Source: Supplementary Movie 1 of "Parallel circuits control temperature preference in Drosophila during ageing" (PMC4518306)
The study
The authors ask how dopaminergic neurons and mushroom body circuits in the brain of adult Drosophila take part in temperature preference, and how this changes with age. They use calcium imaging, genetic silencing and optogenetics.

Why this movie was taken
It is the raw recording behind Figure 7b, a feasibility test of stimulating one part of a neuron group by light while recording another part. The brain of a living fly is imaged through an opened head capsule. Ddc-GAL4, used for the dopaminergic PAM-M9 neurons, drives both the calcium sensor GCaMP1.6 (grey, brighter when calcium rises) and the red-shifted channelrhodopsin ReaChR. Right: two-photon image (910 nm). Dotted blue box: region with cell bodies and fibres, lit by the 561 nm laser; dotted red outline: fibres at the mushroom body β′-tip, where fluorescence is measured. Left: plot of ΔF/F0 (%) in the red region; blue arrows mark the five laser pulses; a vertical line appears to be a time cursor. Scans take 0.5 s, with a pulse after every 20th scan. Playback speed and retinal feeding for this fly are not stated; no clock or scale bar is visible.

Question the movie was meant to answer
Does calcium in the red region change when the blue region is illuminated, and how does any change relate to the pulses?

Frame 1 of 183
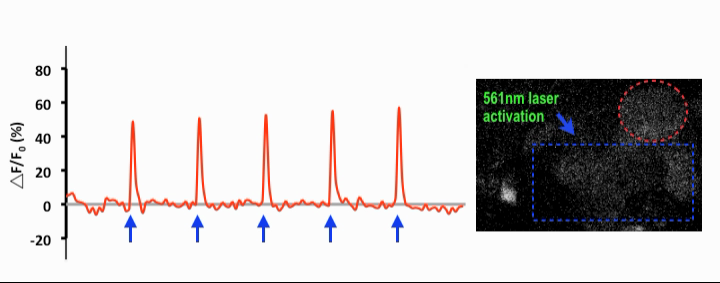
PAM dopaminergic neurons keep their cell bodies in the anterior brain and send fibres into the mushroom body. There, the M9 group supplies the β′-tip, where dopamine can adjust how Kenyon cells drive their output neurons. Normally, a spike reaching these terminals opens voltage-gated calcium channels, and the calcium entry triggers dopamine release. Here ReaChR, a light-gated cation channel that needs retinal, should depolarise the neurons in the lit region of somata and fibres. GCaMP1.6 then tests whether that excitation reaches the β′-tip. Because Ddc-GAL4 also labels other dopaminergic and serotonergic neurons, and the β′-tip fibres carry ReaChR too, scattered light or indirect activation could contribute.

The neurons appear to be at rest: GCaMP is faint and grainy in both the β′-tip and the lit region, as expected for this dim sensor at low calcium. A compact bright patch outside both regions may be a strongly expressing soma, but its identity is uncertain. The plot already shows the whole recording, with five brief β′-tip rises of about 50–57%, one at each pulse, that return near baseline. They forecast repeatable, pulse-locked responses with no sign of fatigue, although laser light leaking into the detector could also produce pulse-locked peaks.

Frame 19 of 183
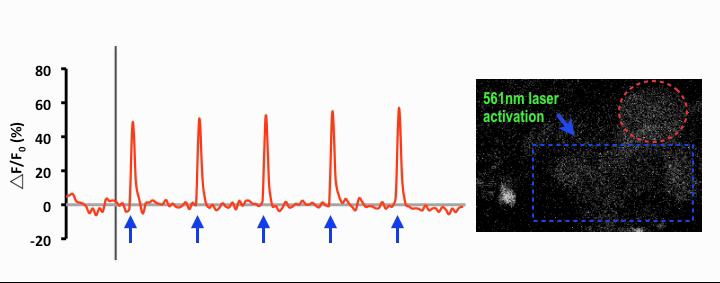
The PAM neurons stay at rest before the first 561 nm pulse. GCaMP in the β′-tip fibres remains dim and grainy, and the trace up to the cursor wanders only between about +7% and −6%, far below the roughly 50% rises to come. Part of that wandering is a real fade: over the first 8 s or so the β′-tip loses nearly a tenth of its brightness and the lit neuropil dims by a similar share, while the bright patch beside it holds steady.

This quiet stretch serves as an internal control. ReaChR can be driven by two infrared photons, best near 975–1000 nm (PMC5067533), so the 910 nm scanning beam might itself have depolarised the neurons, yet it evokes no pulse-sized transient here. Because the fade is shared by the responsive neuropil, noise in one region does not explain it. It could be bleaching or a small response to scan onset that wears off, and one recording cannot separate these. A weak, steady depolarisation could still be hidden within F0. Spontaneous firing is not excluded either, since single spikes gave GCaMP1.6 no clear signal in pyramidal cells (PMC2262942).

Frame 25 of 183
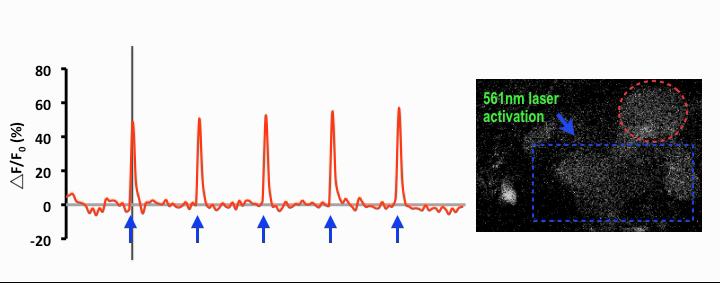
The first light pulse has now excited the Ddc neurons, and calcium is high in the β′-tip fibres: the cursor sits at the first peak, where GCaMP reaches about 49% above baseline, after being slightly below zero just before the pulse. The whole rise happens within one 0.5 s scan. ReaChR probably depolarises the lit somata and fibres, spikes travel to the terminals, and voltage-gated channels there admit calcium.

GCaMP also brightens in the lobed neuropil inside the lit region and in a patch just outside it, while dark gaps stay dark and the compact bright patch gains less than a tenth. This pattern weakens the uniform laser-leak explanation I raised earlier. The bright image is the 21st scan, the one that follows the pulse; if the light was off by then, fluorescence excited directly by the pulse would not appear in it, although the pulse length is not stated. The response outside the box could reflect conduction along shared neurites, recruitment of connected neurons, or scattered light acting directly on ReaChR, so this frame does not prove propagation to the β′-tip.

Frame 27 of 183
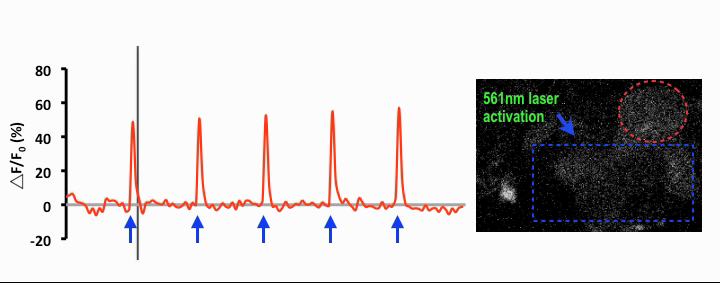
The Ddc neurons are now recovering from the first pulse, and calcium in the β′-tip fibres is falling almost as quickly as it rose. In this next scan, half a second after the peak, about 70% of the added GCaMP signal has gone, leaving the fibres some 13% above rest, and the plotted trace heads on through a small, slower shoulder. Probably ReaChR closes, the membrane repolarises and voltage-gated channels shut, while buffers and calcium pumps clear the terminals. A related sensor, GCaMP2, halves its signal in roughly half a second in pyramidal cells (PMC2262942), so the sensor itself may set part of this pace, and 0.5 s scans cannot give a true decay constant.

The lobed neuropil inside the lit region and the patch just outside it dim along with the β′-tip, while the compact bright patch stays bright. Recovery is therefore shared across the responsive neuropil, with no visible order of spread. Signal left over in this scan fits calcium clearance better than light present only during the pulse, but the pulse length is not stated.

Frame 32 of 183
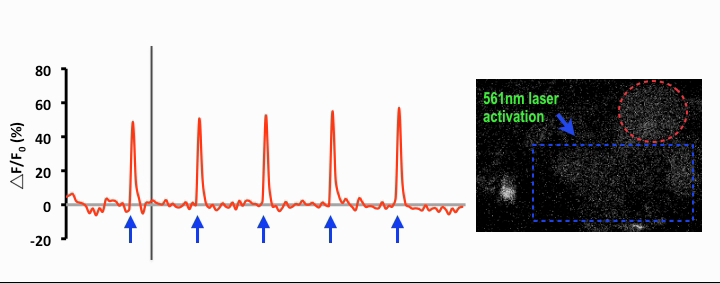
The β′-tip fibres have completed their recovery and are back at resting calcium. GCaMP passes through baseline to about −5% roughly 1.5 s after the peak, then returns to about +2% within another second or so. The lobed neuropil in the lit region is also dim and grainy again, so neither area shows lasting activity.

The brief dip could mean that the neurons hyperpolarised after firing and paused a tonic calcium entry. However, it is no deeper than the pre-pulse fluctuations, and the plotted trace shows no comparable dip after every later pulse, so noise is the safer reading.

The clean return is more informative. ReaChR closes slowly compared with many channelrhodopsins, yet any remaining current is evidently too weak to keep β′-tip calcium visibly raised, and the 910 nm scan does not restart the response. The circuit likewise shows no self-sustaining excitation at this resolution, leaving the fibres near baseline well before the next pulse.

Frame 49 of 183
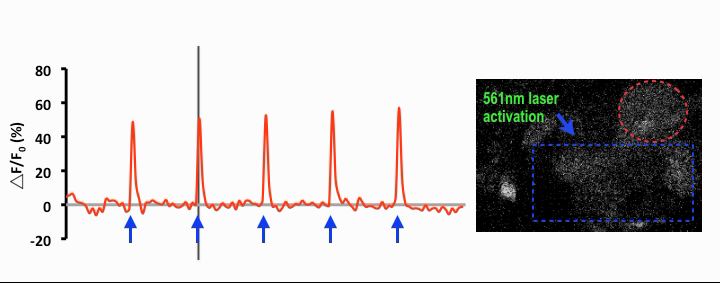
The Ddc neurons have responded to the second pulse much as they did to the first, so about 10 s of rest is enough for them to become excitable again. Between pulses, β′-tip calcium stayed within a few percent of baseline. GCaMP then climbed within a single scan to a plotted peak of about 51%, against 49% before. In the images the β′-tip brightens slightly less than at the first pulse, so the small plotted gain is not evidence of a stronger response.

Within that gap, ReaChR must have recovered from most of any desensitisation, and probably the voltage-gated calcium channels from any inactivation. The quiet interval followed by a rise on cue, again in the scan that follows the pulse, makes spontaneous bursting an unlikely cause.

The same neuropil brightens again, in the lit region and in the patch outside it, while the compact bright patch again barely changes. The light therefore seems to engage the same set of processes each time. Repetition does not reveal the route, however: conduction from the lit region and scattered light acting on β′-tip ReaChR would recur equally well, as would tissue fluorescence if the pulse lasted into the scan.

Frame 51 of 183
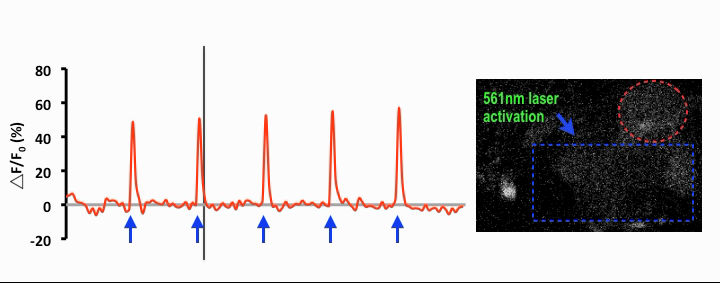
The Ddc neurons are already shutting down their second response, and the β′-tip fibres have cleared most of the added calcium. Half a second after the peak the fibres are only about 10% above rest, much as after the first pulse. Calcium removal therefore seems to work as well as before: buffers, pumps and mitochondria are probably not overloaded, and calcium is not building up from pulse to pulse. If this signal reflects terminal calcium, any dopamine release it drives should also come in short bursts, although release is not measured here.

The neuropil in the lit region and the patch outside it also dim between consecutive scans, but the outside patch still stands about a third above its resting level. Whether it recovers more slowly cannot be judged from one noisy scan. The remainder in the β′-tip, seen after both pulses, fits calcium or GCaMP relaxing over a few hundred milliseconds; fluorescence excited by the pulse should vanish with the light, unless the pulse lasted into this scan.

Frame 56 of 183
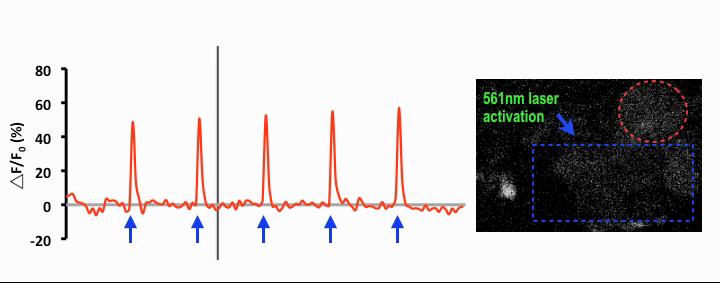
The β′-tip fibres have returned to rest after the second pulse. GCaMP reaches baseline in a little over a second after the peak, then stays between about 0 and −3% for the next second or two. The lobed neuropil in the lit region and the patch outside it are again dim and grainy, with only scan-to-scan flicker.

The roughly −5% dip that followed the first response does not return at that depth. This supports reading it as noise, although a weak, variable after-hyperpolarisation would be hard to detect with this sensor.

Two responses of similar size have now both returned to nearly the same baseline, with no delayed second rise. Any dopamine released, acting through autoreceptors or through the mushroom body feedback loops known from other work, therefore leaves no visible lasting change in β′-tip calcium here. Changes in dopamine signalling or in Kenyon cells would not be detected.

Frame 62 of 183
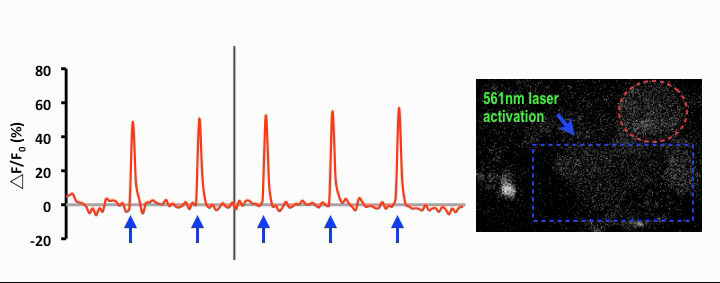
The Ddc neurons stay at rest midway between the second and third pulses, with no visible response to report. About 5 s after the second peak, GCaMP in the β′-tip fibres fluctuates only within about 3% of baseline, and the neuropil in the lit region shows nothing beyond scan-to-scan flicker.

In other work, some dopaminergic neurons that supply the mushroom body show ongoing calcium activity that varies with the fly's movement or feeding state. No rise of comparable size to the light responses appears here, so the β′-tip fibres have a steady background against which to judge the next pulse. Weaker ongoing activity could still be present, since GCaMP1.6 is insensitive and averaging over the whole β′-tip would dilute signals from a few fibres. The steady baseline also gives no sign that two pulses have bleached the sensor or left calcium regulation impaired.

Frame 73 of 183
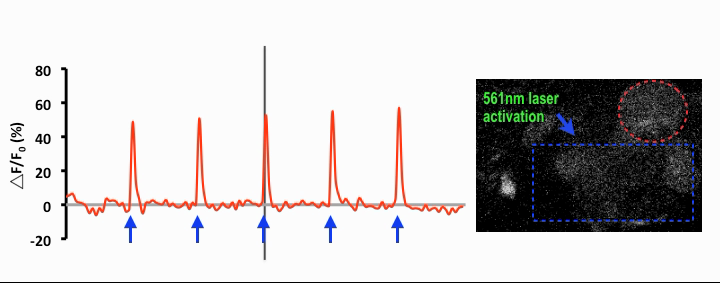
The third pulse has excited the Ddc neurons again, and β′-tip calcium is at its peak, plotted at about 53%. The fibres had stayed within about 3% of baseline until then, and the rise again took a single scan. The lobed neuropil in the lit region and the patch outside it brighten in that same scan, so the same areas respond and no order of spread is resolved.

The plotted peaks so far run about 49, 51 and 53%, but the fibres themselves do not show this climb: in the images the β′-tip brightens by about 43, 36 and 42%. Potentiation is therefore not supported. The repeat does argue against a steep loss of calcium entry or strong, progressive ReaChR desensitisation. The brain is also drifting slowly under the fixed outlines, by now about a sixth of the β′-tip outline's height, carrying a dense band of fibres from its lower edge further inside, so small differences between peaks could come from which fibres are being measured.

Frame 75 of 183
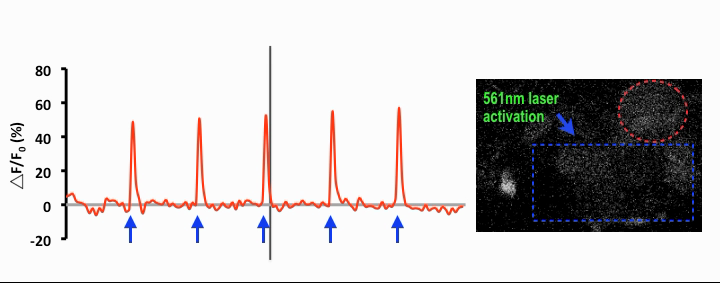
The Ddc neurons are ending their third response, and the β′-tip fibres are losing calcium as quickly as after the first two pulses. Half a second after the peak, GCaMP in the β′-tip is only about 11% above rest, against roughly 10–13% at the same delay before. The neuropil in the lit region and the patch outside it dim over the same step, and the compact bright patch again stays bright.

The decay is not visibly slower than before. Calcium entry is therefore still well within the capacity of buffers and pumps, and there is no sign that ReaChR stays open longer with repetition. A small slowing could be missed at 0.5 s per scan. The remainder in the scan after the peak has now appeared three times at similar size, which suits calcium clearance or sensor relaxation better than light present only during a brief pulse.

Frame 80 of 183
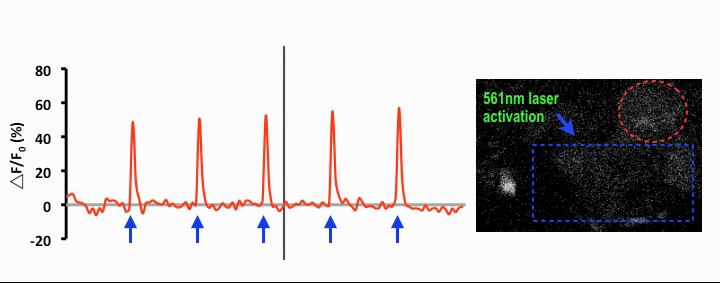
The β′-tip fibres have returned to resting calcium after the third pulse. GCaMP slips to about −3 or −4%, then is back near zero roughly 2.5 to 3 s after the peak. The neuropil in the lit region and the patch outside it stay dim, with only flicker between scans. The small undershoot remains within the pre-pulse noise, so an after-hyperpolarisation is still unproven.

This third decline reached baseline a full second after its peak, with little of the late, low shoulder that followed the first two. That late part is close to the noise, so its absence says little. The earlier remainder, about a tenth above rest in the scan straight after the peak, was present this time too and is the sounder evidence for calcium being cleared or leaving the sensor.

Three cycles now end without a raised baseline, which suggests that neither lingering ReaChR current nor accumulated calcium visibly carries over towards the next pulse.

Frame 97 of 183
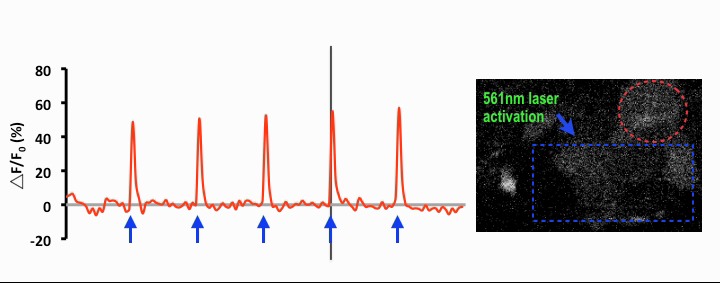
The Ddc neurons have been excited again by the fourth pulse, and β′-tip calcium is at its peak, which the trace puts at about 55%. Before this the fibres stayed within about 3% of baseline, and the jump came within one scan. The lobed neuropil in the lit region and the patch outside it brighten with the β′-tip.

Four plotted peaks now climb in order, each by about 2 points, yet the β′-tip images do not follow: their rises run about 43, 36, 42 and 36%. The lit neuropil shows no growth either. Facilitation of excitability or calcium entry is therefore not established, and how the plot was normalised may matter more than the neurons.

The compact bright patch rises by only a few percent at each pulse, against about 35–60% in most of the responding neuropil. Very few of its pixels reach the display ceiling, so saturation is a poor explanation for this weak response. The dark gaps remain the better evidence against laser leak, because leak would add light there too.

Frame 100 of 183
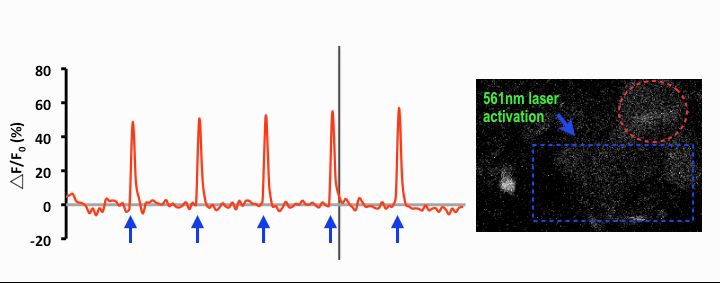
The Ddc neurons are ending their fourth response, and the β′-tip fibres have lost nearly all of the added calcium. A second after the peak GCaMP is only a few percent above baseline: about 8% or less remained after the first half second, and the rest is draining as a low tail. The lobed neuropil in the lit region and the patch outside it dim over the same interval, the outside patch being the last to settle.

Within the β′-tip, a faint band of fibres remains visible while the diffuse signal around it fades. It is the dense spot that lay near the lower edge of the outline at the start and has drifted towards the middle with the brain. The band brightened along with its surroundings at each peak and is now back at its own higher resting level, so it probably holds dense or strongly expressing fibres.

The low tail in the second after the peak comes and goes between pulses and is close to the noise. The remainder in the scan straight after the peak is repeatable, and is the better sign of calcium being cleared or of GCaMP1.6 releasing it.

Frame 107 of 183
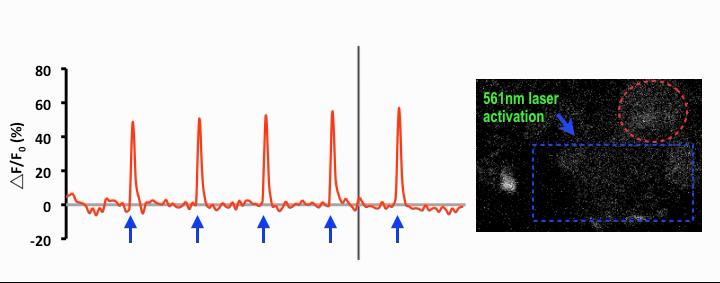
The β′-tip fibres have settled back to resting calcium after the fourth response, with the next pulse still about 6 s away. GCaMP finishes its low tail near baseline, then wavers between about −3% and +4% over the next two to three seconds. The lit neuropil and the patch outside it show only scan-to-scan flicker.

This tail ends without the immediate dip seen after the first pulse. The small dip here comes more than 3 s after the peak and soon reverses, so it is a poor match for a stereotyped after-hyperpolarisation. The small rises could be weak spontaneous activity or slight brain movement, but they are no larger than the fluctuations before any pulse. Four responses have therefore left no visible sustained calcium load.

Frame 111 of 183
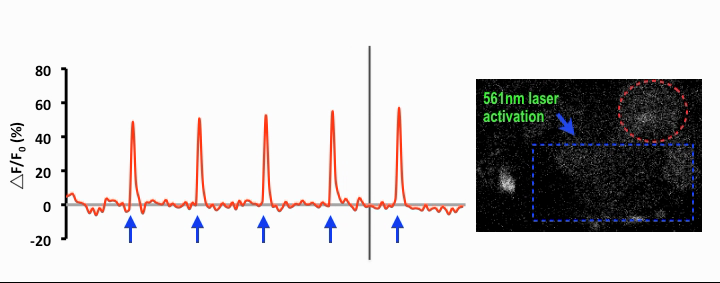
The β′-tip fibres remain at resting calcium, about 5.5 s after the fourth response and 4.5 s before the next pulse. The small rise to about +4% has gone within roughly a second, and GCaMP now sits flat at about −1%. No sustained brightening appears in the β′-tip or the lit neuropil, so noise remains more likely than spontaneous activity. The faint fibre band is still visible at baseline, which supports my guess that it is resting fluorescence.

Resting β′-tip fluorescence has hardly changed since the first pulse, even though the brain has by now slid by more than a fifth of the outline's height. The slide therefore swaps some fibres for others without much altering the average, so it gives no false calcium rise between pulses. It could still change which fibres contribute to each peak, and this limits how closely the size of one response can be compared with another.

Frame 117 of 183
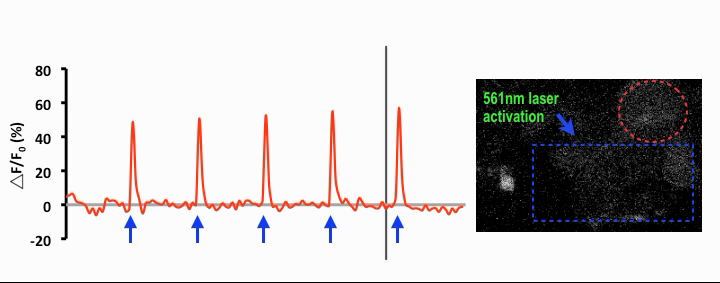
The Ddc neurons show no visible response, and β′-tip calcium stays at rest about 8 s after the fourth peak and 2 s before the fifth. GCaMP makes one small bump to about +1 or +2% and then sits near −2%, well within the earlier fluctuations. Neither the lit neuropil nor the β′-tip brightens beyond scan-to-scan flicker.

After four evenly spaced pulses, the fibres show no early rise as the next one approaches. The responses therefore depend on each pulse rather than on a rhythm that the circuit has picked up.

Resting calcium is not climbing towards the fifth pulse either, so nothing here suggests that the neurons are becoming progressively more excited. A depolarisation too small to open many calcium channels would escape GCaMP, but without clear growth in the image responses there is little reason to propose one.

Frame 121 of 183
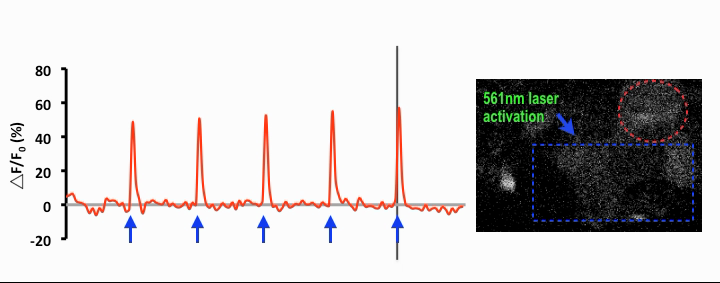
The Ddc neurons are responding to the fifth pulse, and β′-tip calcium is at its peak, plotted at about 57%, the highest of the series. The fibres held within a few percent of baseline until the pulse, then brightened between one scan and the next. The neuropil in the lit region and the patch outside it brighten in the same step, while the dark gaps stay dark, so the route to the β′-tip is still unresolved. The dense fibre band brightens by about a third, in step with the diffuse signal around it, so it responds too.

The plotted peaks now run about 49, 51, 53, 55 and 57%. The β′-tip images give about 43, 36, 42, 36 and 37% instead, and the lit neuropil is level or slightly declining. The neat climb thus belongs to the plot and is not visible in the tissue; it may come from how baseline or background was treated. Facilitation is therefore unproven. The plot shows no rundown, and the images allow at most a modest one.

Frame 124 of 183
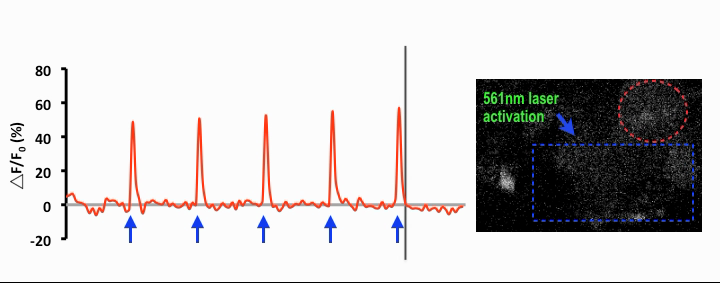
The Ddc neurons are ending their fifth response, and the β′-tip fibres are back close to resting calcium. GCaMP falls from a plotted 57% to within a few percent of baseline in roughly a second, with about 14% still present half a second after the peak. The lit neuropil and the patch outside it dim over the same scans.

Across the five pulses, the β′-tip and the lit neuropil each keep a little over a quarter of their added signal in the scan after the peak, with no steady lengthening. Buffers and pumps probably still have capacity to spare, and ReaChR closure does not visibly slow. The patch outside the lit region keeps rather more, about two fifths, so calcium may be removed more slowly there or enter for longer, for instance through recruited partners. Fluorescence excited only by the light should fade everywhere alike, so this difference favours calcium.

The dense fibre band in the β′-tip falls back with its surroundings but remains about one and a half times as bright as they are, which supports the view that these fibres respond on top of a higher resting signal.

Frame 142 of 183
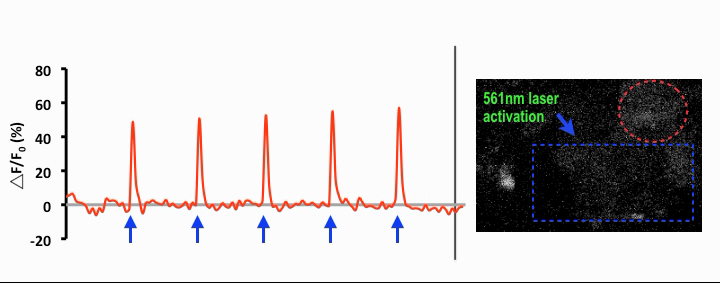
The β′-tip fibres have stayed at low calcium for about 8 s since the fifth response, with no second rise or rebound. The plotted trace settles slightly lower than after earlier pulses: it lies mostly between about −2 and −5%, touching zero only briefly, where previous gaps straddled baseline. The β′-tip images do not show this sag; their mean brightness is the same as before the fifth pulse. The lit neuropil and the patch outside it show only scan-to-scan flicker, and the dense fibre band keeps its resting signal.

The fifth response therefore leaves no sustained calcium load or lingering ReaChR drive that GCaMP can detect. Because the plotted sag is not matched in the images, there is little reason to invoke a reduced tonic calcium entry, for example through hyperpolarisation or dopamine autoreceptors, and neither was tested. A small difference in the measured area or in the baseline used for the plot is a simpler explanation.

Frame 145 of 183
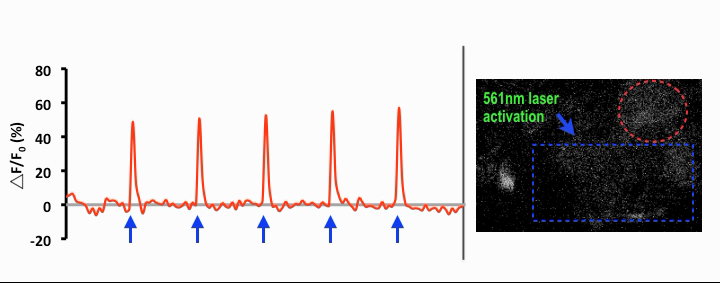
The β′-tip fibres finish the recording at resting calcium, nearly 10 s after the fifth pulse. The plotted GCaMP signal climbs from about −5% to near −1% in the last second or two, while the lit neuropil and β′-tip show only flicker. The late plotted sag was therefore at least partly reversible, which with the level images makes bleaching or a pause in tonic calcium entry unlikely.

The trace stops about when a sixth response would be due, so it cannot test whether the circuit would respond without light.

Across the whole recording, β′-tip signal rose by about half in the plot, and by about two fifths in the displayed images, after each of five pulses and recovered within seconds, with no sign of failure. This fits ReaChR-driven excitation reaching the terminals, which was the point of the feasibility test. Flies lacking ReaChR or retinal would be needed to exclude pulse-evoked fluorescence, and better-confined light or blocked spiking to separate conduction from direct activation of β′-tip ReaChR.

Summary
Ddc neurons, including PAM-M9, carry ReaChR, so 561 nm light should depolarise the lit somata and fibres. Spikes or spreading depolarisation would then open calcium channels in the β′-tip, where GCaMP1.6 reports calcium. From the scan schedule, pulses fell at about 10, 20, 30, 40 and 50 s in a 60 s recording. Before the first pulse the β′-tip and lit neuropil faded by about a tenth, with no pulse-sized event. The β′-tip then rose once after each pulse, within a single 0.5 s scan, to plotted peaks near 49, 51, 53, 55 and 57%. About 70% of the added signal had gone by the next scan, and the fibres were at or near rest within 1–3 s. Neuropil in the lit region and a patch outside it brightened in the same scan, with no resolved order. No lasting calcium load or unprompted rise of similar size appeared. Probably ReaChR closes and buffers and pumps clear the terminals, ready for the next pulse.

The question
Yes: β′-tip signal rises after every pulse, five times out of five, by about half in the plot and two fifths in the displayed images, and returns to baseline in between. Frames 25, 49, 73, 97 and 121 show the rises; frames 19, 62, 111 and 117 show the quiet gaps. The timing link is clear: the bright scan is always the one following the pulse. The mechanism is only partly answered. Dark gaps stay dark, which argues against uniform laser leak, and signal persisting into the next scan favours calcium over fluorescence excited by a brief pulse, though the pulse length is not stated. But 0.5 s scanning cannot show signal travelling from the lit region, and scattered light could activate β′-tip ReaChR directly. Flies lacking ReaChR or retinal, and flies with blocked spiking, are needed.

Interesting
1. The plotted peaks grow by an even 2 points per pulse, but the β′-tip images do not: they rise about 43, 36, 42, 36 and 37%. Meanwhile the brain drifts by about a quarter of the β′-tip outline's height, moving a dense fibre band from its edge to its middle. Facilitation is therefore unproven; how the plot was normalised is a likelier source. I am fairly confident of the mismatch, not of its cause. Reanalysing the raw, motion-corrected data would test it.

2. The compact bright patch gains only about 4–9% per pulse while neuropil gains 35–60% or more. If it is a soma, calcium channels may be concentrated in the neurites; non-neuronal fluorescence is an alternative. Few of its pixels reach the display ceiling, so saturation is unlikely. Confidence is low on its identity. A membrane marker would help.

3. Neuropil outside the lit box responds too, and keeps about two fifths of its rise in the next scan, against just over a quarter in the β′-tip and lit neuropil. Excitation may spread through shared neurites or connected neurons and last longer there, or light may scatter. I am confident of the brightening, moderately of the slower recovery, not of the route. Restricting ReaChR to M9, scanning faster and blocking synaptic transmission would separate these.

